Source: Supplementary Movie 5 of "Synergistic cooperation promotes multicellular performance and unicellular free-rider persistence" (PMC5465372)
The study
The authors grow budding yeasts under daily selection for rapid sinking in a tube. This yields "snowflakes", clusters of cells that stay attached after division. They compare how snowflakes of two species, Kluyveromyces lactis and Saccharomyces cerevisiae, settle.

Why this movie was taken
It is the S. cerevisiae example at high density (100% overnight culture) in YPD, the medium in which the clusters evolved. Culture is pipetted into the top of a vertical glass chamber and filmed with a custom video microscope. Only about 5% of the culture is visible (stained with safranin); the rest is present but unseen. Analysed videos were inverted and the median of each pixel was subtracted, so stained clusters appear bright on black. Coloured lines are TrackMate tracks showing position ± 0.5 s; their colour gives the particle's average relative velocity. Field about 2.2 x 1.6 mm; playback 2x actual speed. Recordings were made at 0.05 s per frame; no clock or scale bar is visible in the frames supplied.

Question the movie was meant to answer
How do individual snowflake clusters move in a dense suspension, and how does their motion relate to cluster size and neighbours?

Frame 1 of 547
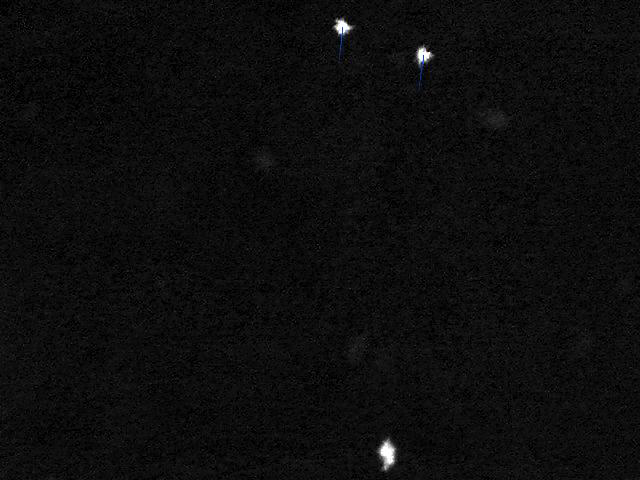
Snowflake yeast clusters of *S. cerevisiae* are sinking passively through YPD. Each cluster is a branched group of cells in which daughters stay attached to their mothers after division; in other snowflake lines this often follows loss of Ace2, which switches on the enzymes that cut the septum. Yeast cannot swim, so a cluster moves because its cells are denser than the medium. Driving weight grows with cell number faster than drag does, so an isolated larger cluster should fall faster, which is what daily selection for sinking rewards. In a crowded culture, neighbours can alter this through collisions, displaced fluid flowing upward, or groups sinking together. The movie asks which influences dominate.

At the start, three sharply stained clusters, roughly 50–100 µm across, are in view, with several faint ones probably lying outside the focal plane. The apparent emptiness is misleading, since about 95% of the culture is unstained and unseen. The two upper clusters have similar sizes and nearly parallel, downward tracks. As no earlier positions exist, these must show the coming half second, implying about 0.2 mm/s for both. Similar size or a shared flow could explain the match; one frame cannot separate them. The lowest cluster, the largest in focus, has no visible track yet.

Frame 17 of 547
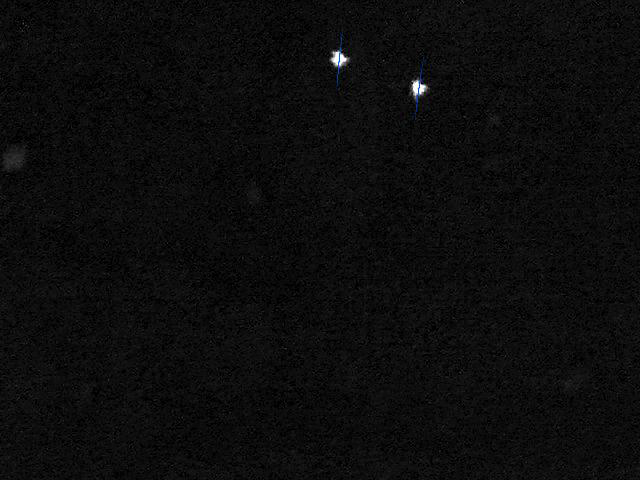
The clusters fall steadily, and the first hint of size-dependent sinking appears. The largest in-focus cluster drops out of view below at roughly 1.3 times the speed of the upper pair, as expected if weight outgrows drag. But a faint cluster at the field's edge descends faster still, about one and a half times the pair's speed, without being visibly larger, so local flow or its depth in the chamber may matter too. The upper pair keeps nearly constant spacing, with no sign of collision or pairing.

All the clusters I can follow also drift slightly to the same side, some more than others. That fits a shared fluid current, although a tilted chamber would look similar. The edge cluster sharpens and then dims, while others fade out, probably because they move through the focal depth.

Four times in this interval every cluster jumps double its usual step at once, so the file is missing time points. Counting them, at 0.05 s per step, the pair falls at about 0.11 mm/s, below the 0.2 mm/s implied by track length; relative speeds are safer than absolute ones.

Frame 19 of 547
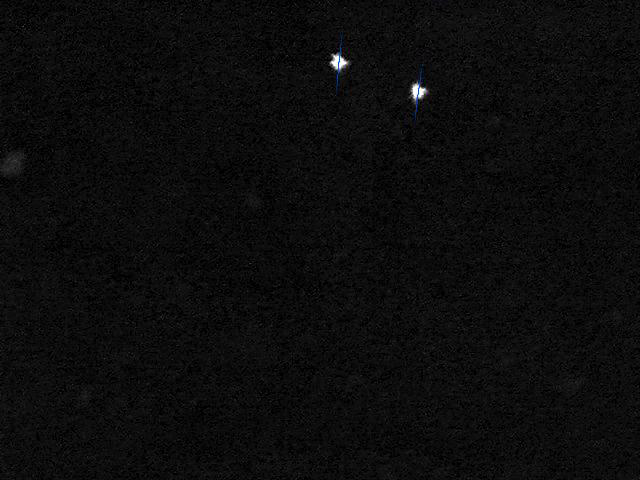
The clusters are still sinking steadily, and little else changes over this tenth of a second. The sharp pair moves down by equal small steps, holding about four and a half cluster diameters apart and showing neither attraction nor collision. At this size and speed viscosity overwhelms inertia (Reynolds number roughly 0.01), so each cluster's excess weight is almost instantly balanced by drag. A steady fall therefore means that the local flow around the pair is not changing much, not that unseen neighbours have no effect.

Both clusters keep their lobed outlines, with no clear tumbling or shedding of cells. This fits branches held firmly by mother–daughter attachments and falling under little net twisting, although the interval is too short to rule out slow rotation.

The blurred cluster at the edge still seems to descend faster than the pair, by perhaps half, which keeps depth-dependent flow a possible influence beside size. Blur hides its true size, so it cannot test the size rule.

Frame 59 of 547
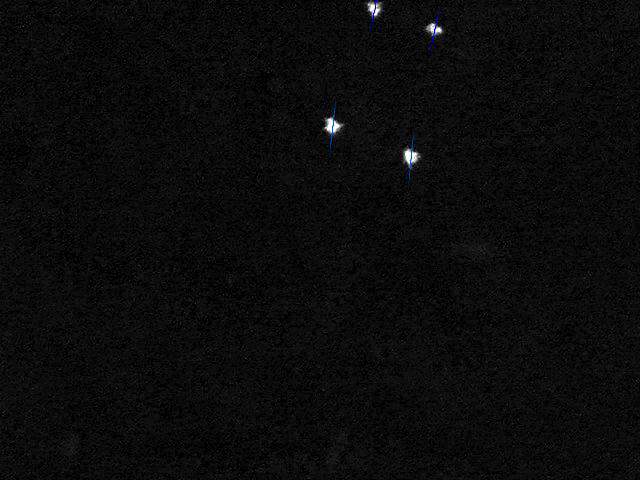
A second pair of snowflakes sinks into view from above, more slowly than the first, so clusters in this suspension do not share one speed. They descend about 15–20% slower, at roughly 0.09 mm/s. They also look slightly smaller, by about 15% in projected width, as expected if extra cells add weight faster than drag, but they are dimmer too, and unseen neighbours could slow them.

The newcomers drift sideways at a steeper angle than the original pair. A tilted chamber alone would give every cluster the same angle, so uneven fluid flow, or branched clusters gliding obliquely, now looks more likely.

The original pair sinks about 220 µm at about 0.11 mm/s, with almost unchanged spacing. Its tracks are slightly shorter than at the start, but the opening stretch lacked several time points, which stretched them; with those counted the pair's speed falls by no more than about 5%. The local flow around it is therefore nearly steady. The left cluster keeps its lobe orientation, while the right shows at most a slight turn, so its branches still move as one body. The faint edge cluster drifts out of the field, its size unresolved.

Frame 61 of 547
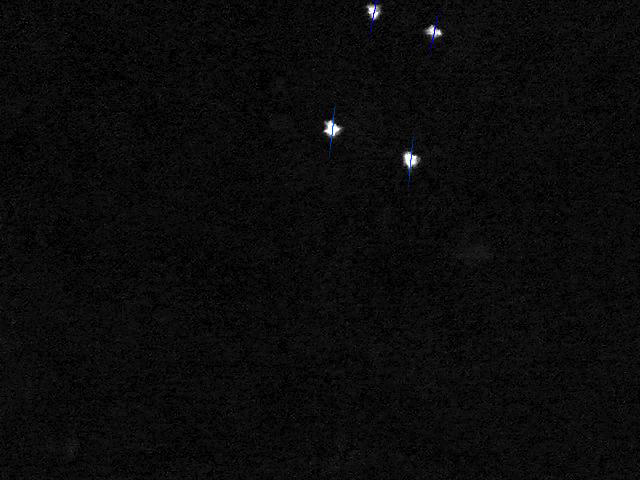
Both pairs of snowflakes keep sinking steadily under their own weight, with no visible change in behaviour over this tenth of a second. Each of the four sharp clusters drops only about 9–10 µm, a small fraction of its own width, and neither pair draws together or separates. The leading pair therefore still falls at roughly 0.1 mm/s. The newcomers' 15–20% slower sinking would widen the gap between pairs by only about 2 µm, less than one pixel, so this interval can neither confirm nor refute a size effect.

A broad, blurred cluster ahead of the leading pair, probably at another depth, also moves down at a broadly similar pace. That offers no sign of strong opposing flow there, but blur makes its speed and size uncertain. The sharp clusters keep their lobes and orientations, so attached mothers and daughters still settle as single bodies, without detectable breakage.

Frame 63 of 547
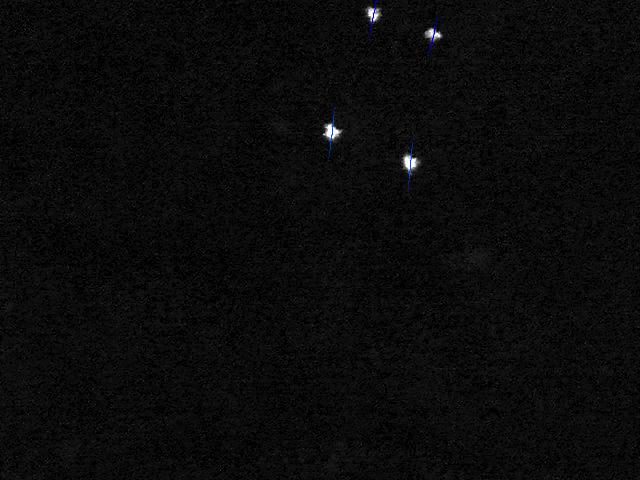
The snowflakes keep settling as intact clusters, with no resolvable change in behaviour over this tenth of a second. Each sharp cluster sinks about 9–11 µm, again close to 0.1 mm/s, and neither pair closes up or separates. The leading pair may move slightly farther than the trailing pair, but the difference is less than one pixel, too small to test the size rule. The blurred cluster ahead also descends, though its faint edges do not allow a reliable speed.

Two alternatives to settling and fluid flow can be set aside. For bodies this large, thermal jostling would displace a cluster by only tens of nanometres in this time, so it cannot explain the motion. Budding usually takes over an hour, while the whole recording lasts only about half a minute, so growth should not alter a cluster's size. Any later change in a cluster's speed would more likely come from its orientation, its neighbours or the flow around it.

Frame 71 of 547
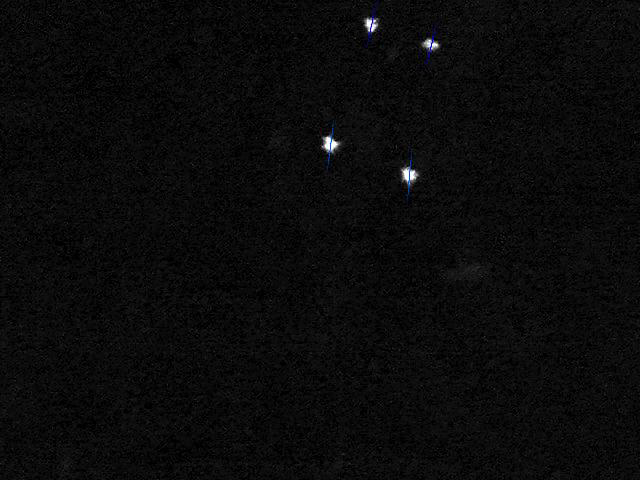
The trailing snowflakes now measurably sink more slowly than the leading pair, supporting the difference suggested earlier by their tracks. Over 0.4 s, the leaders fall about 42–44 µm and the trailing pair about 34–37 µm, roughly 15–20% less, so the gap between pairs opens by several micrometres. With excess weight balanced by viscous drag, compact clusters of equal density would need a diameter difference of only about 10% to produce this contrast. The trailing clusters look slightly smaller, so size could account for it, but a difference that small is close to the blur of their outlines.

Within each pair, spacing barely changes, so there is no visible sign of either partner catching or capturing the other. The trailing pair's path also remains more oblique. Size alone should not cause sideways drift, so gentle flow stirred by unseen neighbours probably contributes, though gliding of lopsided clusters remains possible. No cluster visibly tumbles or breaks.

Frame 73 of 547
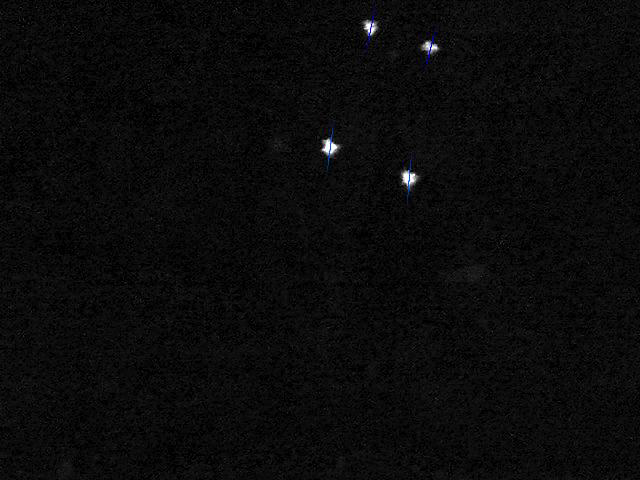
The snowflakes keep settling as intact bodies, with no resolvable change over this tenth of a second. The four sharp clusters each sink about 9–11 µm and hold their spacing, so any speed difference between the pairs remains within the measurement error. Their average-speed coding still separates leaders from followers, but it describes whole tracks rather than a fresh change.

Several faint clusters, including one beside a leader and one near the trailing pair, are probably at other depths. They too move down, so nothing suggests a strong opposing current at those depths, but their blur hides modest differences in speed.

Pair spacing of about four diameters overstates each cluster's isolation. With only 5% stained, random mixing would put the nearest unseen snowflake at roughly a third of the distance to the nearest stained one. Because viscous disturbances reach many diameters, hidden neighbours could influence a cluster's speed more than its visible partner does, without any visible collision.

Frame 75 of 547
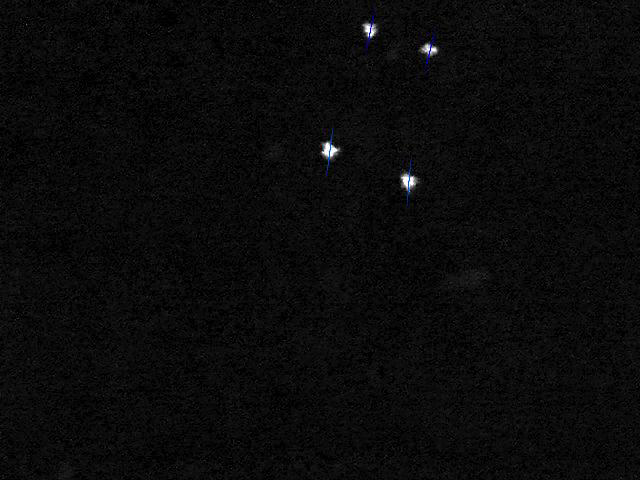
The snowflakes keep settling steadily as intact bodies. Each of the four sharp clusters sinks roughly 8–11 µm in this tenth of a second, and spacing within each pair holds, so there is no measurable acceleration, capture or collision. A faint cluster beside one leader may be descending somewhat faster and drifting further sideways than that leader. If so, speed and flow probably differ between depths, but a tenth of a second is too short to settle it for a blurred outline.

Cluster structure also limits how well outline can predict speed. Snowflake branches leave medium-filled gaps, and the lobed outlines here fit that architecture; in other snowflake work, variation in packing changes total volume at a fixed cell number [PMC8860445]. Trapped medium adds volume without excess weight, so two clusters of similar width could sink differently if one packs its cells more tightly. My earlier estimate of a 10% diameter difference assumed equal density, so packing is another possible reason that the trailing pair has lagged.

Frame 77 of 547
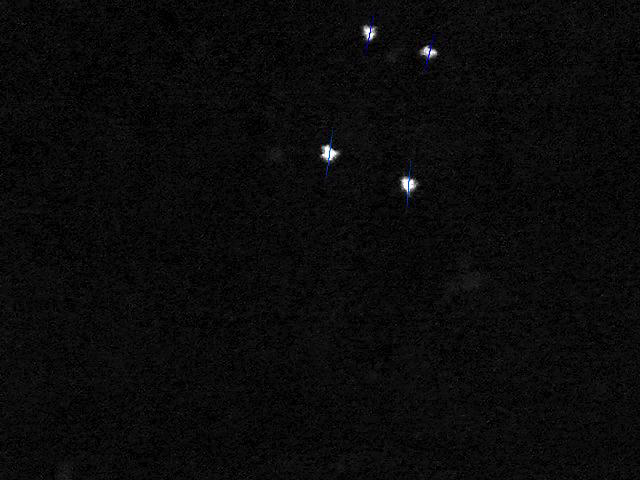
The snowflakes keep settling steadily as intact bodies, with no resolvable change in behaviour. All four sharp clusters sink roughly 8–11 µm in this tenth of a second, and their spacing holds within measurement error, so the trailing pair's slower fall cannot be tested again here. Their lobes keep the same orientation, so neither turning nor loss of attached cells is detectable.

The faint cluster beside one leader cannot be compared with it over one tenth of a second, but over the last 0.8 s it has descended about 20% faster, roughly 0.127 against 0.105 mm/s, with somewhat more sideways drift. Its faintness suggests another depth, so flow may differ between depths; it could equally be a heavier cluster, because blur hides its size. The wide blurred cluster ahead changes outline too erratically to reveal any real rearrangement of its cells.

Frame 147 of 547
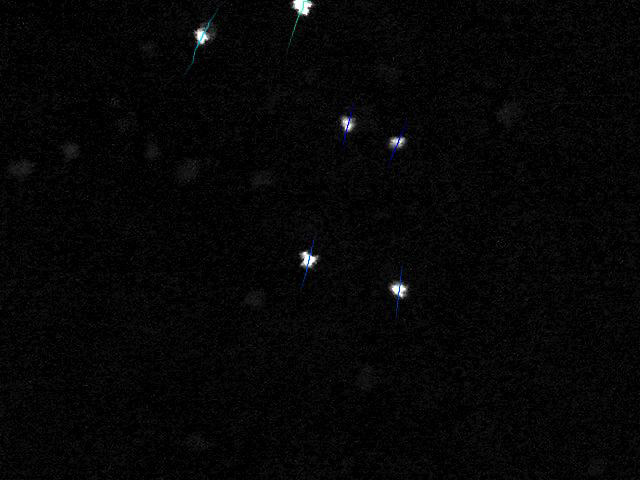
A denser, faster group of snowflakes is now arriving, and local flow looks increasingly important beside size. Several sharp clusters enter from above and the side, with many faint ones. One sharp newcomer sinks at about 0.11 mm/s, against roughly 0.10 for the leaders, while looking only marginally larger. It also drifts much more steeply sideways, and several faint clusters near it descend at about 0.10–0.14. Clusters sinking together can drag medium down with them, so this may be a crowded patch falling as a group; denser packing of cells or chance could also contribute.

Over 3.7 s, counting a few missing time points, the first trailing pair falls about 15% less than the leaders, widening the gap by some 50 µm and confirming their slower fall. Both pairs also slow slightly, by 5–8%, as weak return flow would cause. Spacing within pairs no longer holds: the trailing partners converge by about 35 µm while the leaders separate by a similar amount, almost entirely sideways. Equal compact spheres sinking slowly neither attract nor repel, so uneven flow or oblique gliding of lopsided clusters is likelier than capture. No cluster visibly breaks or collides.

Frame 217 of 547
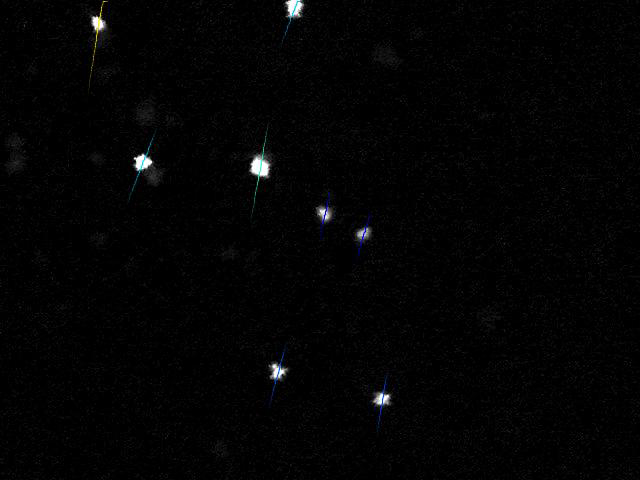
Size now clearly sorts some snowflakes, but not all of them. The largest sharp newcomer sinks at about 0.14 mm/s, the leaders at just under 0.10 and the slightly smaller trailing pair at 0.08, the order expected when added cells raise weight faster than drag. Yet a visibly smaller cluster arrives behind them, and its track suggests it is the fastest of all, perhaps 30% faster than the large one. Tighter cell packing could contribute, but a sinking stream of unseen neighbours is probably needed too.

The large newcomer closes to within about three and a half of its own diameters of the trailing pair without touching it. The pair does not speed up; it slows by about 5%, hinting at return flow from hidden clusters.

A blurred cluster overlaps the other newcomer, then slips below it. Since both continue separately, this looks like passing at different depths. Meanwhile that newcomer loses over half its signal for just under a second and regains its outline, with no fragments, so this is not cell loss. The trailing partners keep converging and the leaders keep separating, so these drifts have now lasted through two intervals.

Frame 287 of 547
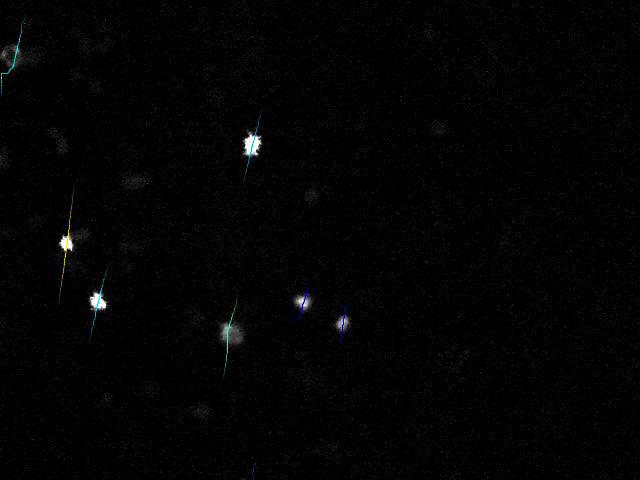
The snowflakes now overtake one another, yet neighbours barely change pace. The largest sharp cluster holds about 0.14 mm/s and passes the trailing pair at roughly 240 µm without contact or capture. The pair does not speed up but continues to slow, to about 0.073.

The smaller cluster behind is confirmed fastest, at about 0.18 mm/s, so visible size alone cannot predict speed. It closes from about 500 to 230 µm on another sharp cluster, which stays near 0.115. If both lie at similar depths, as their focus suggests, any sinking stream carrying the fast one must be narrow. My claim that a stream is probably needed is therefore weaker; tighter packing may matter more, or hidden neighbours and chamber walls may damp shared flow.

The trailing partners stop converging, holding about 150 µm apart, so their approach did not lead to capture; the leaders still separate as they exit. At the end the largest cluster loses half its signal, its leading part first. Entering a fixed patch where background subtraction removes signal fits this better than leaving focus, and no fragments appear.

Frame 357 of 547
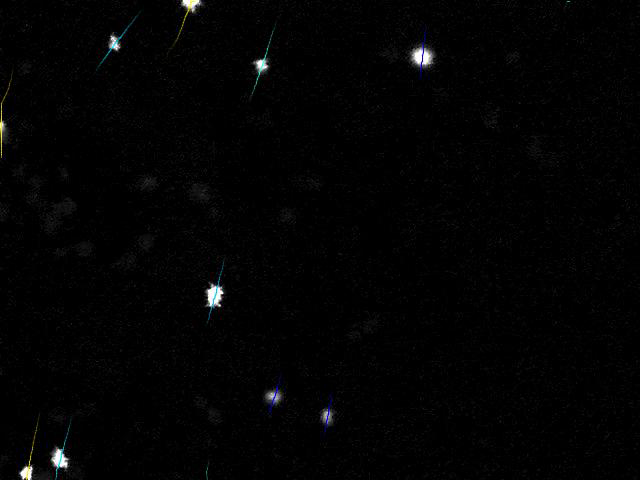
Snowflakes are now passing close to one another without pairing, while sideways drift varies across the suspension. The small fast cluster keeps about 0.17 mm/s and overtakes a larger one at roughly 110 µm, about two diameters. The overtaken cluster stays near 0.12 mm/s, gaining only a few per cent. If their depths match, dragged medium should have hurried it by more, perhaps a fifth, so they may be separated in depth, or walls may damp the flow; shared flow alone cannot explain their speeds, and differences in cell packing become more plausible.

Flow still probably matters. Among clusters entering from above, a small one drifts almost 40° from vertical and two others sink at about 0.12–0.16 mm/s. Farther across, a broad, rounded cluster falls nearly straight at only about 0.09, although blur may exaggerate its size. The slow pair, now near 0.07, separates by about 40 µm, mostly sideways, so its earlier convergence was not capture.

The largest cluster regains full signal, leading side first, and exits at about 0.13 mm/s. That sequence fits leaving a fixed patch in the subtracted background.

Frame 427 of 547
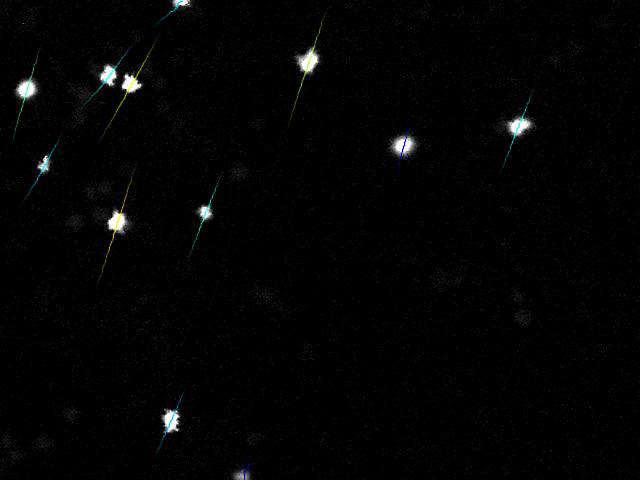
Size sorts the local group of snowflakes well, while close neighbours leave little mark on speed. One larger cluster sinks at about 0.18 mm/s and overtakes two smaller ones at roughly 0.10 and 0.12, never nearer than about 250 µm, which fits added cells raising weight faster than drag. It briefly loses half its signal where an earlier cluster also dimmed, so a fixed patch in the background, not cell loss, is the likely cause.

Two similar-sized newcomers give the closest pass yet. The faster (about 0.15 mm/s) slips past the slower (about 0.10) some 80 µm away, centre to centre, with no capture; the slower's pace varies by less than about 10%. Dragged medium acts almost equally from beside and from a little farther ahead, so this steadiness cannot show whether they share a depth.

The broad cluster remains the exception: it slows from about 0.09 to 0.07 mm/s, while a similar-looking one beyond it sinks almost twice as fast. With no visible neighbour close by, rising return flow or drift toward a wall could slow it; looser packing could add a constant deficit.

Paths also bend: the broad cluster and a lower one now drift more sideways, while the steepest drifter straightens, suggesting uneven flow from unseen neighbours.

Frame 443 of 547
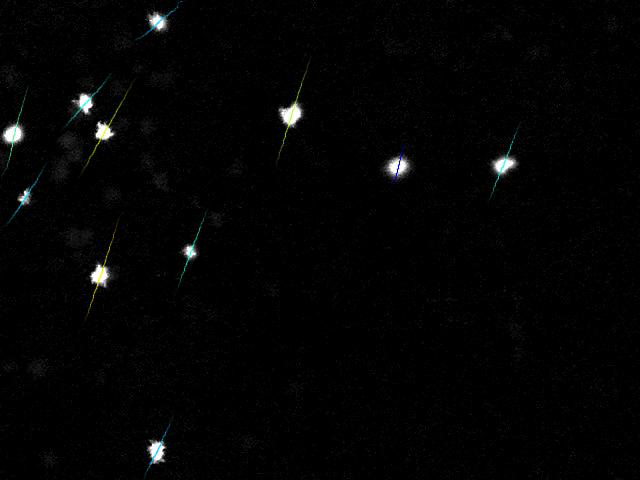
The snowflakes are falling at individual speeds while a sideways current seems to carry them in groups. The close-passing pair shows this: the faster cluster still sinks at about 0.15 mm/s and the slower at 0.09, opening their separation from about 80 to 118 µm without capture, yet both drift sideways at 0.07–0.08 mm/s. A newcomer above drifts similarly but sinks at only about 0.065, so its path slants nearly 50°. Shared drift and similar sharpness suggest the pair may lie at similar depths; differences in weight or cell packing may separate their speeds.

The broad, blurred cluster moves sideways at only about 0.02 mm/s and still sinks at just under 0.07. It may be near a chamber wall, where drag rises and currents weaken, which would explain its slowness without looser packing.

Larger clusters still lead locally: one sinks at about 0.17 mm/s, against 0.10–0.12 for two smaller neighbours.

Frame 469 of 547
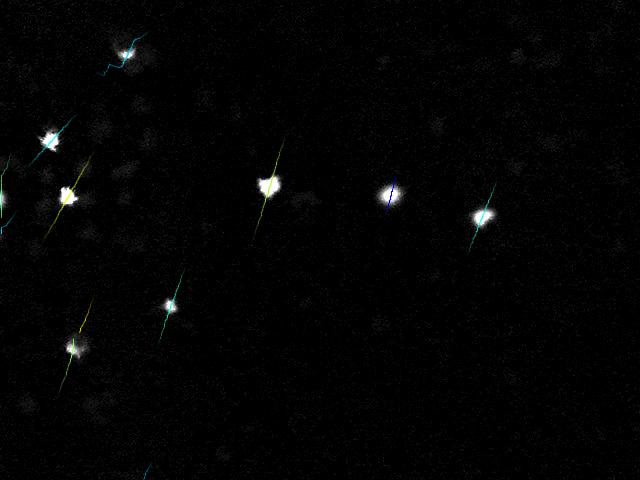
The snowflakes keep falling at distinct individual speeds while a shared sideways current probably carries the close-passing pair. Over 1.5 s, counting missing time points, the faster partner sinks at about 0.15 mm/s and the slower at 0.085, so their separation grows from 118 to 200 µm. Yet both drift sideways by almost the same amount, as passengers in one current would. Two larger clusters again outpace the small one near them (0.165 against 0.125), while the broad cluster stays slowest, at about 0.065. Nearly every cluster holds its speed to within about 5%, so nothing in the flow changes abruptly.

One large cluster dims to a ring, then its leading side brightens first. Background subtraction over a stationary object could cause this, as with the earlier dimmings, so its kinked track need not mean depth change or cell loss. The steepest, slow drifter higher up begins to lose its signal as well, with a kinked track; a blurred neighbour sits against it, and whether this is focus, overlap or subtraction is not clear.

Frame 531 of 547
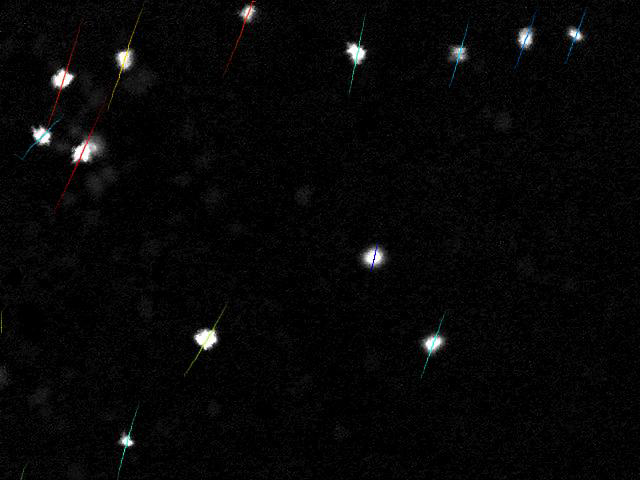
Speed now falls off across the newly arriving group of snowflakes, suggesting that regional flow acts alongside size. Newcomers on the side with more faint clusters sink at about 0.19–0.22 mm/s, the middle one at 0.14, and the three farthest across at only 0.095–0.11, although some of similar size differ nearly twofold. Faint clusters show the same slope across the field. A crowded patch dragging medium down could produce this.

Yet one snowflake among the fast ones still sinks at 0.075 mm/s, drifting about 45° from vertical. A fast newcomer passes it at roughly 155 µm without visibly hurrying it, though little change would be expected at that distance; it may have looser packing or lie at another depth. A blurred cluster stays close behind that newcomer; if they are near in depth, shared drag could speed both.

Farther down, a large cluster slows by about 20% as its sideways drift grows, indicating changing flow or oblique gliding. The broad cluster remains slowest, having slowed to about 0.055. The ring-like cluster regained its outline at once, strengthening subtraction over cell loss. The oblique slow one fades almost entirely, then recovers within about a second; others cross the same place at full strength, so a fixed object does not explain it.

